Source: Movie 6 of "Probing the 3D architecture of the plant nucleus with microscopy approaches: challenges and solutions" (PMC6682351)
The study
A review of ways to image plant nuclei in 3D, with case studies. In one, the authors film nuclei in living, intact Arabidopsis roots for many hours, at regular temperature or under heat stress, to follow single nuclei and their heterochromatin.

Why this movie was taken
It belongs to the heat-stress case study, which has one heat-stress film and one regular-temperature film. This file is most likely the heat-stress film, but its caption does not say so. A fluorescent chromatin reporter marks the nuclei (grey); dense heterochromatin patches, called chromocenters, appear as brighter spots. The reporter is probably H2B-RFP and the microscope a spinning disk confocal, as in related figures, but neither is stated for this file. Single panel. The printed clock runs from 0 h to 30 h over 61 frames, so about 30 min per frame. The temperature is not given and there is no scale bar.

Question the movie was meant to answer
What happens to the shape, position and chromatin pattern of individual root nuclei over 30 h of the treatment?

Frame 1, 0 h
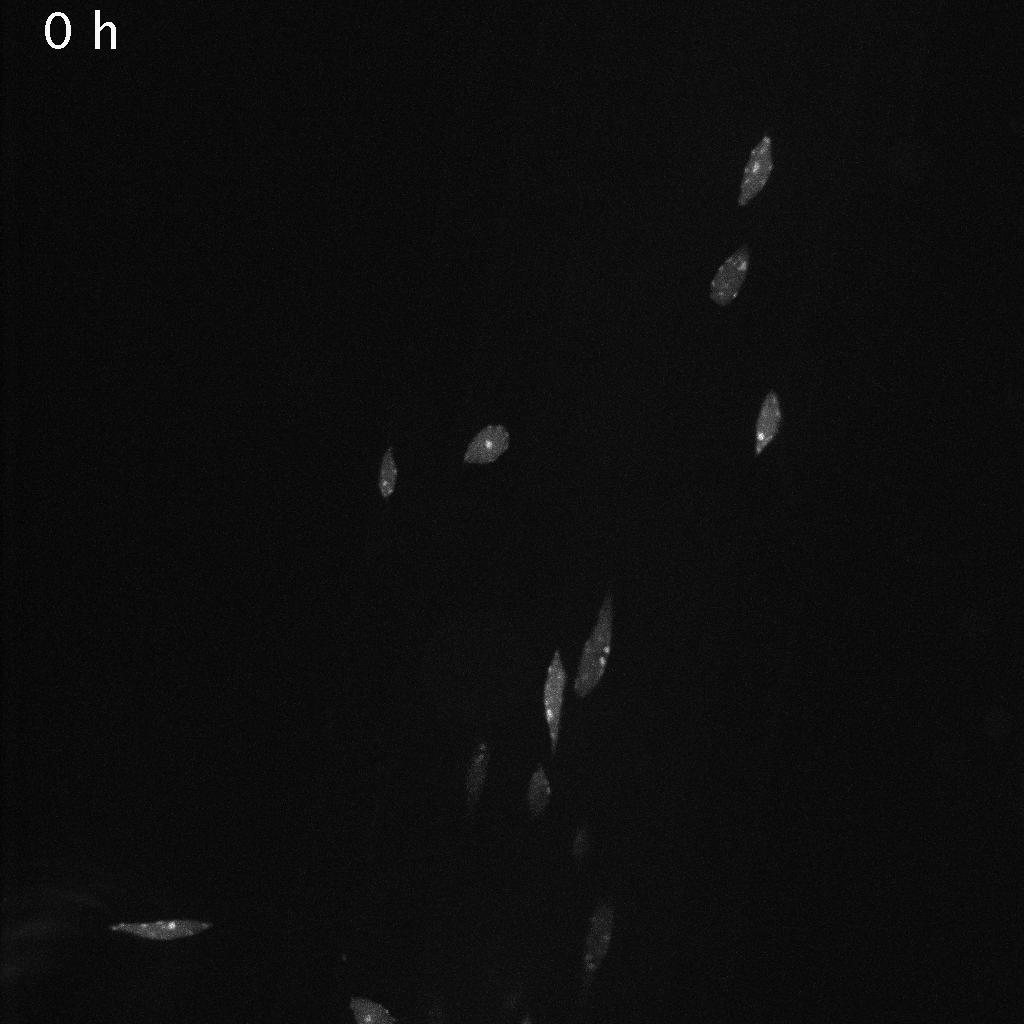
These are interphase nuclei of a living Arabidopsis root, widely spaced and mostly stretched into spindles along a shared direction, presumably the root's long axis. That spacing and shape suggest elongated, differentiated cells, in which a large vacuole confines the nucleus to a thin layer of cytoplasm; spindle-shaped nuclei are normal for root epidermis outside the meristem [PMC8222917]. One slender nucleus lies across this direction, apparently beyond the root's faint outline, so it probably sits in a root hair.

In other work, plant nuclear shape and position depend on actin and myosin XI-i, coupled to the envelope through WIT and SUN-KASH proteins, and on a lamina-like CRWN layer beneath the envelope. Inside, the chromatin reporter fills each nucleus diffusely and concentrates in chromocenters, where centromeric and other silenced repeats are packed together. Several nuclei carry chromocenters along their edge, the usual arrangement, while a plumper one shows a single strong focus near its middle in this view.

The film probably tests whether prolonged heat disturbs this organization. In other work heat lifts heterochromatin silencing [PMC6291795], and in Arabidopsis root epidermis actin is bundled at 35 °C but depolymerized at 41 °C [PMC10051699], so the unstated temperature matters. At 0 h the nuclei look intact: their outlines are smooth and tapered, their chromocenters compact, and none shows mitotic chromosomes. The fainter nuclei probably lie deeper or out of focus, so dimness alone does not indicate less chromatin.

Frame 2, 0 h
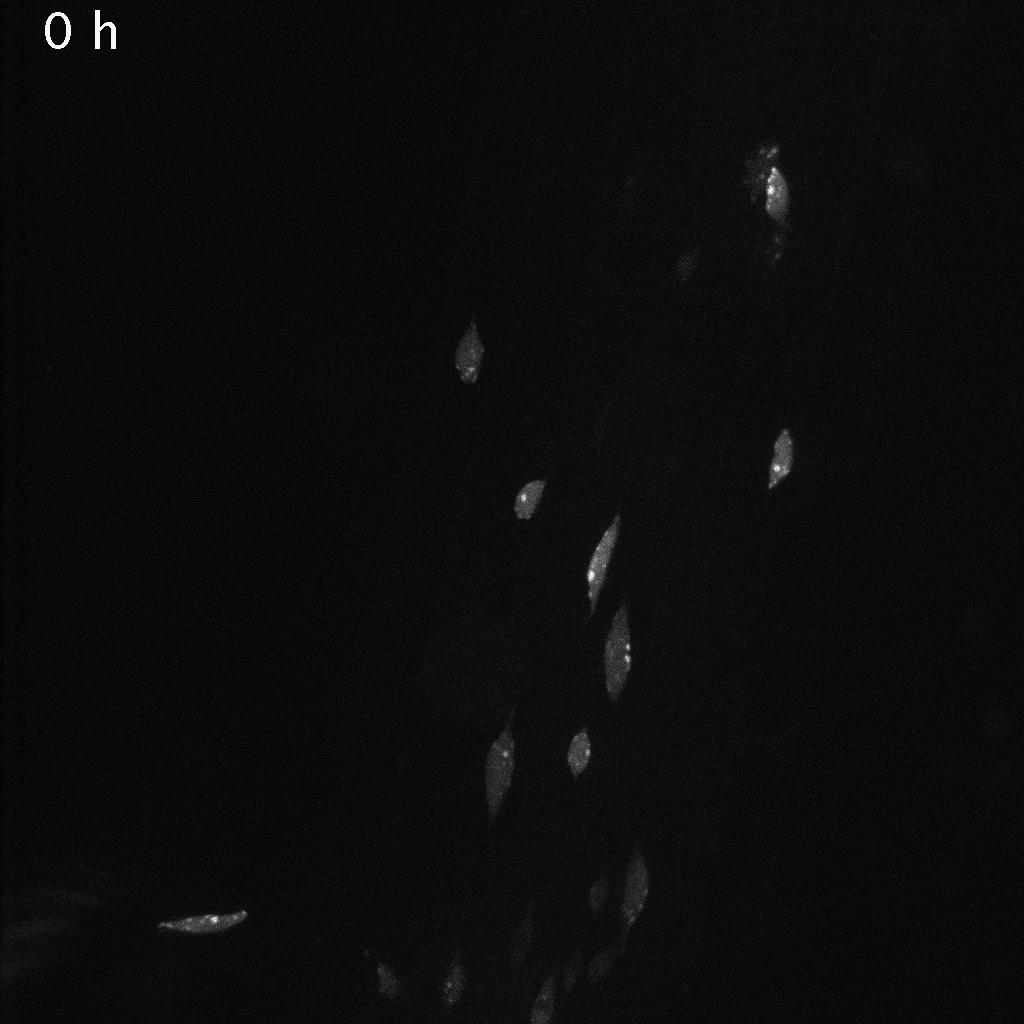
Individual nuclei are migrating inside their cells, independently of one another. The clock still rounds to 0 h, but about 30 min have probably passed. The slender nucleus has moved more than its own length along the root and overtaken its neighbour, which barely advanced and is recognizable by its paired peripheral chromocenters. Several other nuclei shifted the opposite way. Root drift or growth could explain the shared sideways displacement, including that of the crosswise nucleus, but not these opposing movements. Myosin XI-i pulling along actin is the likely motor, so transport probably still works.

The nuclei also deform or turn as they travel: the plumper one now presents a smaller, blunt-ended profile with its focus off-centre. Chromocenters remain compact, giving no sign yet of heat-induced loosening.

Speckles beside the uppermost nucleus could mean chromatin fragmentation, but a nucleus moving during the z-stack could look the same. Newly visible nuclei may simply have entered the imaged volume.

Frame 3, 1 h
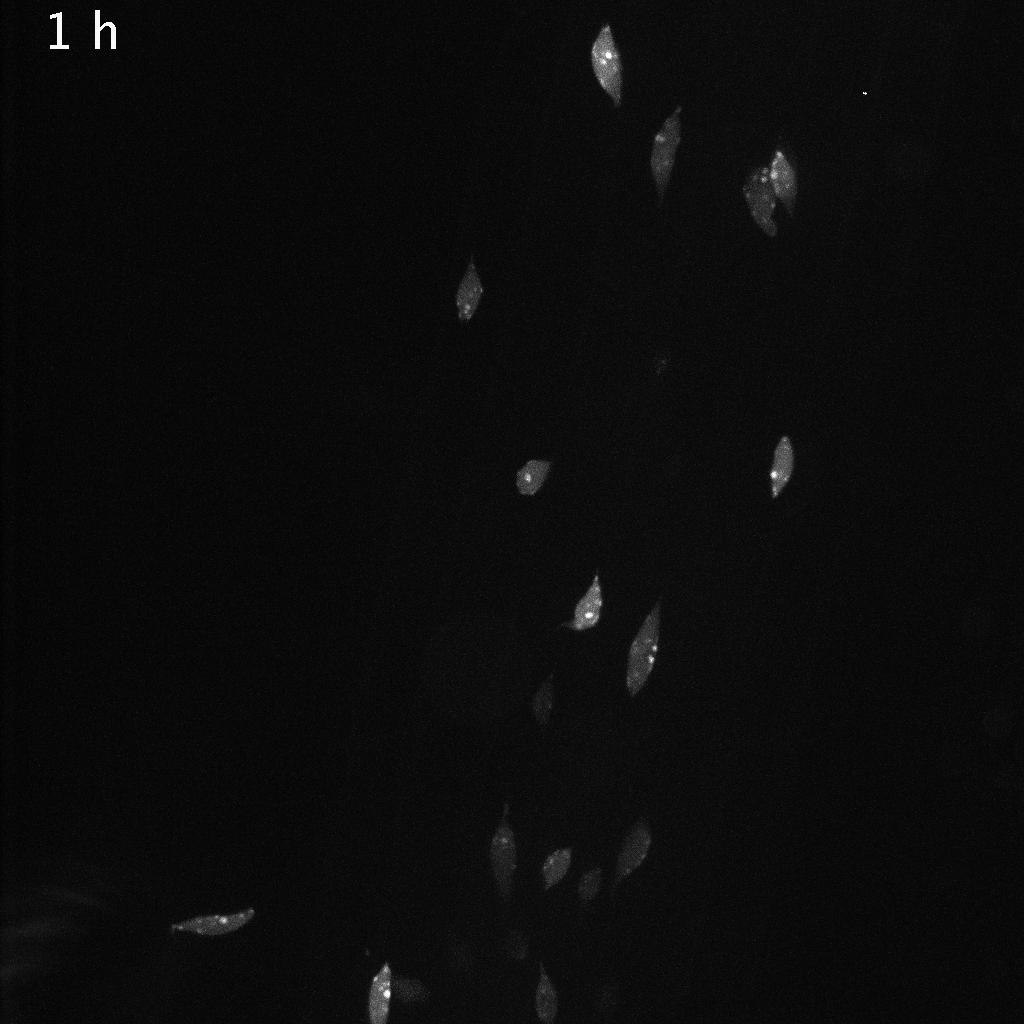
The nuclei keep shuttling both ways along their cells, so transport still works after about an hour. The slender nucleus that overtook its neighbour appears to have reversed, backing up by roughly half its length, while the neighbour with paired chromocenters mainly tilted. Farther along, one spindle-shaped nucleus travelled nearly its own length in that same direction as another, dimmer one moved the opposite way. Reversals and opposing paths fit myosin hauling nuclei along actin cables better than root growth or drift.

The reversing nucleus has also shortened into a plump teardrop, with its point behind and a fine tail bent sideways from its leading, chromocenter-bearing end. Local pulling by the cytoskeleton on that end, or squeezing between vacuole and wall, could distort a flexible envelope this way. Its strong chromocenter stays compact, as do the neighbour's pair, so the shape change has not visibly dispersed heterochromatin.

The earlier speckles are unlikely to be fragmentation: a second, intact nucleus with its own chromocenters now lies there, so they were probably a nucleus caught moving during the scan.

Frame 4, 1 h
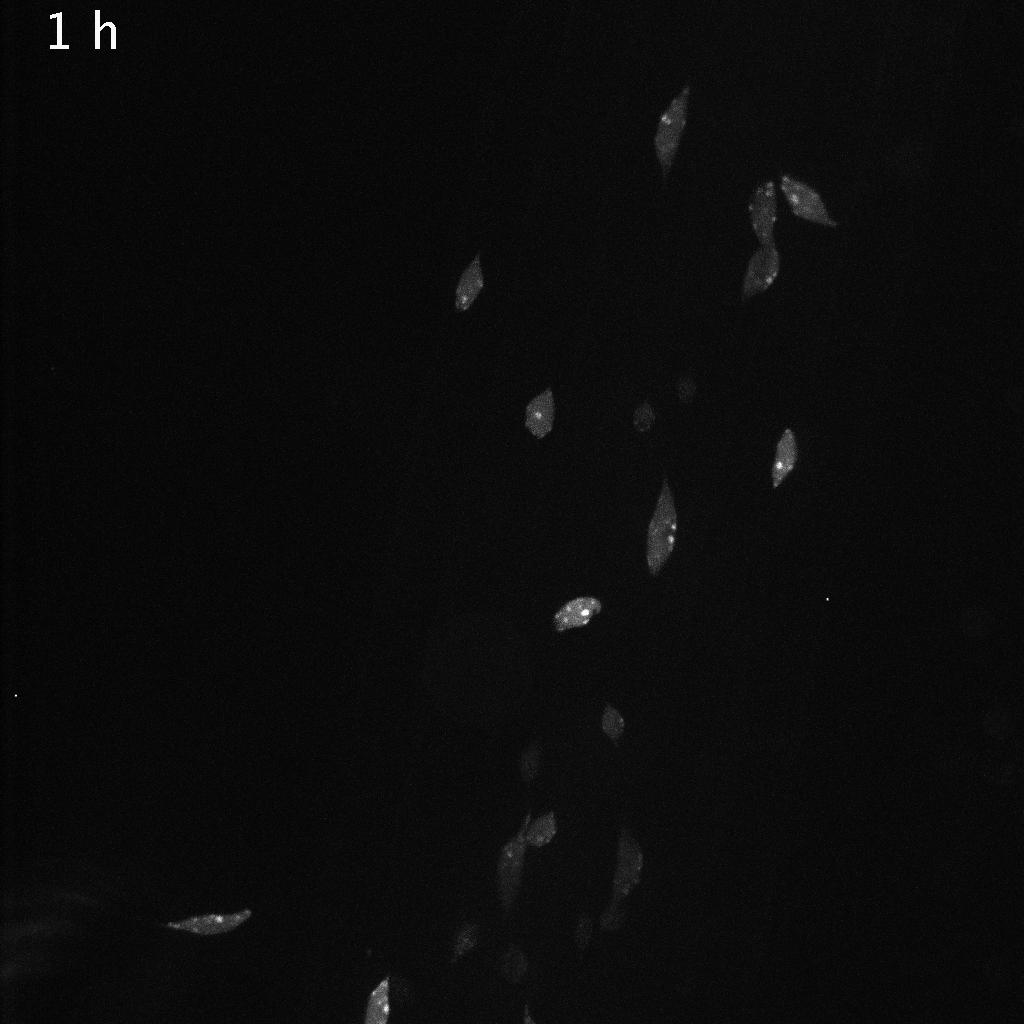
Nuclear transport is intermittent: the nucleus with paired peripheral chromocenters, which had barely advanced before, has now run more than its own length along the root and passed the teardrop-shaped one, which stayed nearly in place. The plumper nucleus also moved over its own length in that direction, while nuclei at the root's side hardly shifted, so this is not whole-root drift. Such stop-and-go travel fits myosin engaging and releasing actin cables, although cytoplasmic streaming could contribute.

The running nucleus kept its taper and both chromocenters on the same edge, so it was carried without rolling noticeably or rearranging its heterochromatin. The teardrop lost its fine tail and rounded into a bean with several compact chromocenters, suggesting that the earlier distortion was reversible.

Farther up, two nuclei appear joined end to end. Division is unlikely, since neither shows condensed chromosomes; a second nucleus probably moved into line, perhaps in an overlapping cell.

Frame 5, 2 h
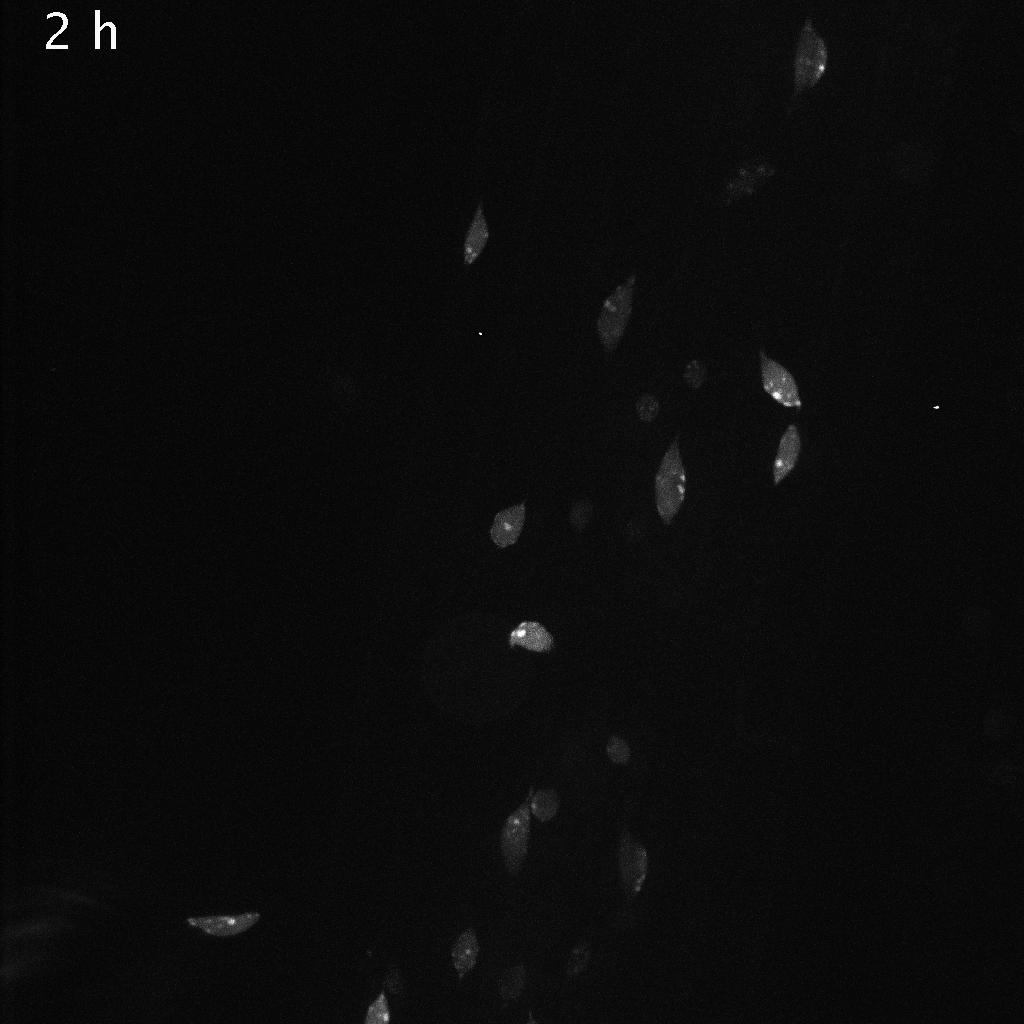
The cells are still moving their nuclei vigorously at about 2 h. The plumper nucleus has reversed, running roughly two lengths back with its focus still central, while the nucleus with paired chromocenters continued about half a length the other way. Others, including one spindle on the root's side and two small round nuclei, barely moved, again arguing against root drift.

A bright nucleus near the former end-to-end pair apparently travelled over two lengths to lie beside that stationary spindle. Its chromocenters now crowd its blunt leading end and a point trails behind, suggesting that it turned or was remodelled under traction. The bean-shaped nucleus rounded into a dome, and the crosswise one now has a flat side, perhaps pressed against wall or vacuole.

The end-to-end pair has come apart, favouring chance alignment over division. Nearby speckles could again be a nucleus caught moving during the scan; fragmentation is not excluded. Elsewhere chromocenters remain compact.

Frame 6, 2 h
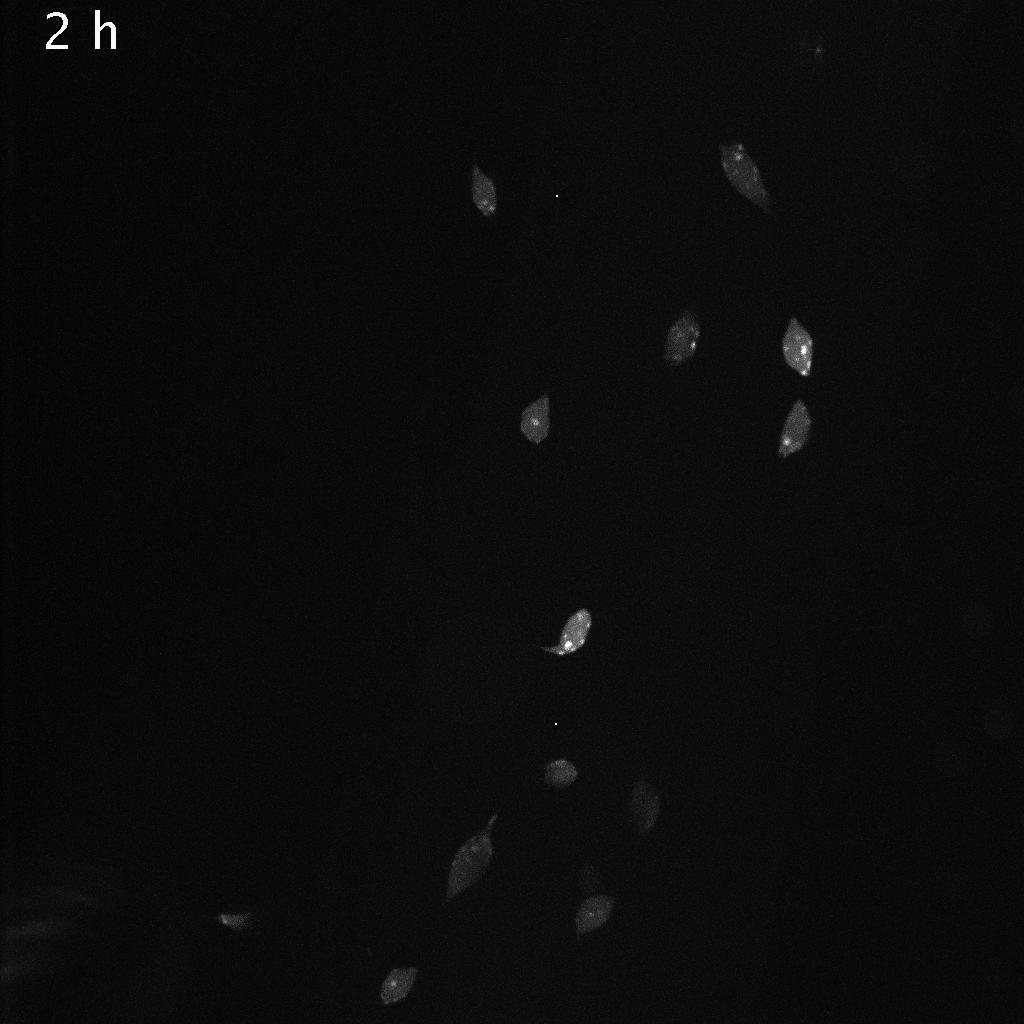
The cells are still hauling and reshaping their nuclei at about 2.5 h. The nucleus with paired chromocenters apparently ran about two lengths along the root, its pair still on the same edge, and the plumper nucleus travelled about two lengths the same way with its single focus still central. The two spindles at the root's side moved that way too, by about half a length. The root's faint walls did not shift sideways, and nuclei moved by very different amounts, so the long runs are active transport rather than drift.

The dome-shaped nucleus has elongated again and drawn out a fine, bent tail from its chromocenter-bearing end. Such repeated loss and return of a tail suggests a deformable envelope under changing traction, rather than progressive damage. Its chromocenters remain compact.

An intact nucleus now lies where the upper speckles were, again favouring motion during the scan over fragmentation. The uppermost nucleus and two small round ones have nearly or completely disappeared, and the crosswise one has shortened sharply. They probably moved out of the imaged depth; this alone does not indicate chromatin loss.

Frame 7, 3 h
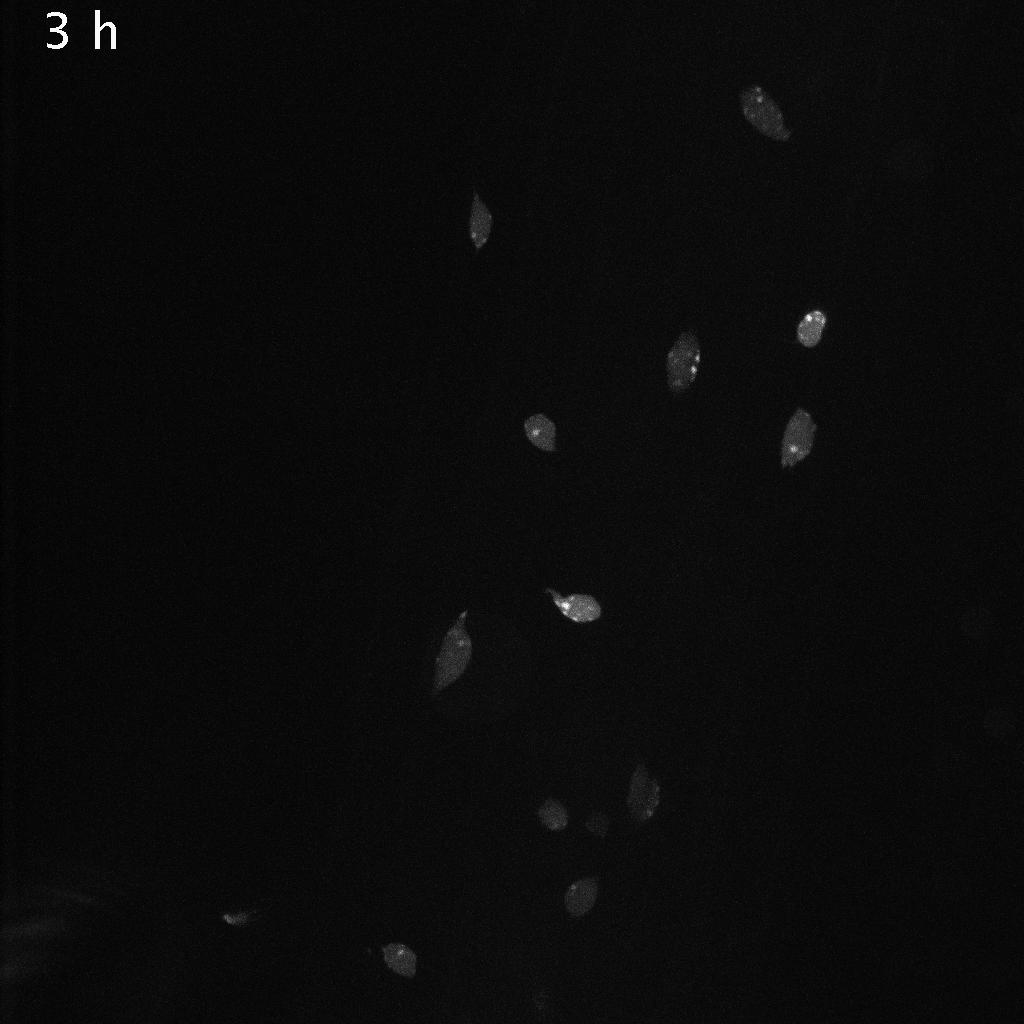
Nuclear transport is still strong at about 3 h: neighbouring nuclei moved in opposite directions while the crosswise one and the root's faint walls stayed put, so whole-root drift contributes little. The longest run was by a spindle-shaped nucleus that travelled roughly two and a half lengths, if the match in shape and brightness is right. It moved toward its thin tail, which already pointed that way before the run. That fits cytoskeletal traction on the leading tip, so a tail need not be trailing drag.

The bright tailed nucleus instead swung from lengthwise to nearly crosswise. Its tail still arises beside the chromocenter-rich end, so that end is probably tethered while the body pivots.

The bright nucleus at the root's side shortened from a pointed shape to a small smooth oval, and its strongest chromocenters now lie at the opposite end. Turning, partly out of the viewing plane, explains this more simply than heterochromatin relocating or chromatin shrinking. Chromocenters remain compact, with no visible loosening.

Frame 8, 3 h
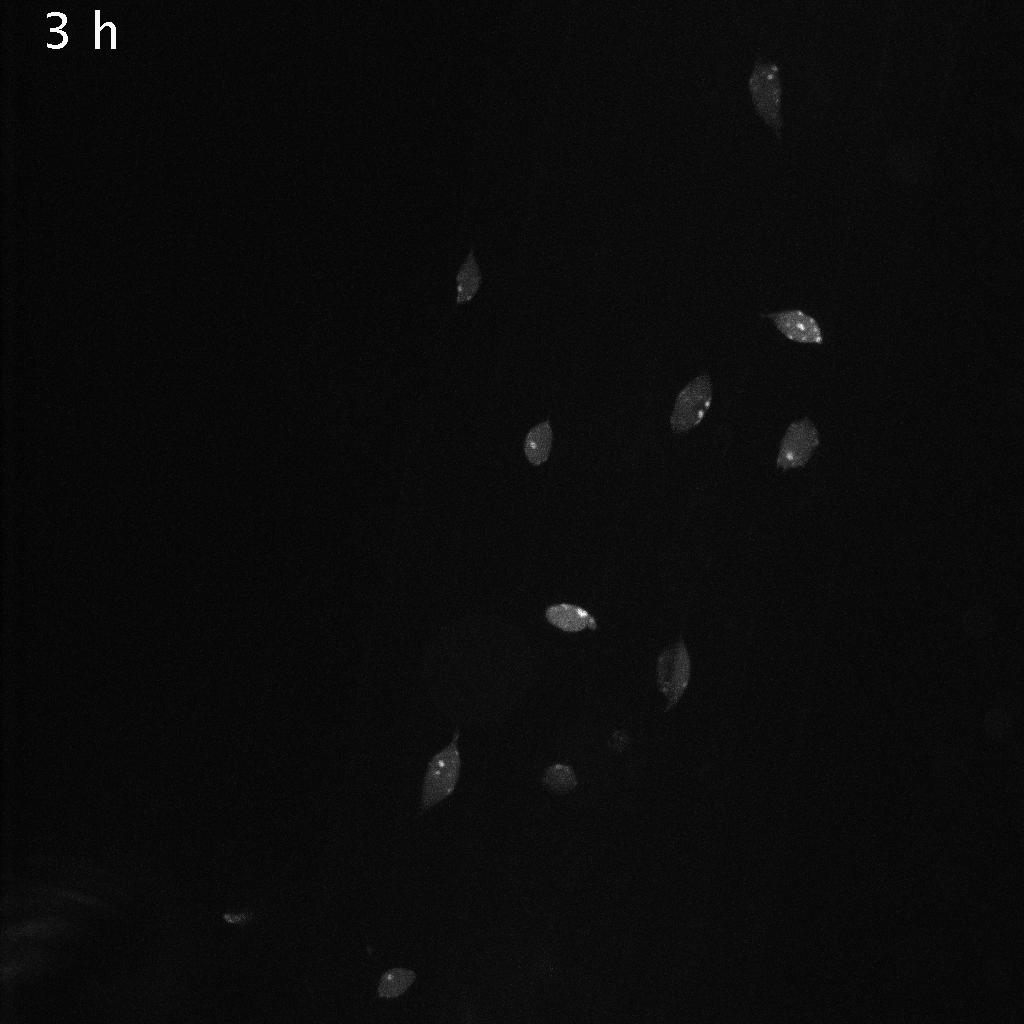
The cells are still running their nuclei in opposite directions at about 3.5 h. The tailed spindle that made the last long run has apparently reversed, retreating about one and a half lengths with its tail still pointing the old way. The tail therefore trails this time, which weakens my idea that it marks the pulled end; it may instead be a persistent tether or a lasting deformation. A dimmer spindle apparently travelled nearly two lengths the opposite way, and now shows a chromatin-poor strip inside, possibly the nucleolus or a fold.

The bright tailed nucleus lost its long tail, and its chromocenter-rich end now faces the other way with a small knob beyond it. It probably flipped end over end, so that end was not firmly tethered. The bright oval at the root's side lengthened crosswise, grew a fine tail and shows many compact chromocenters again, supporting turning over shrinkage.

Heterochromatin still shows no loosening.

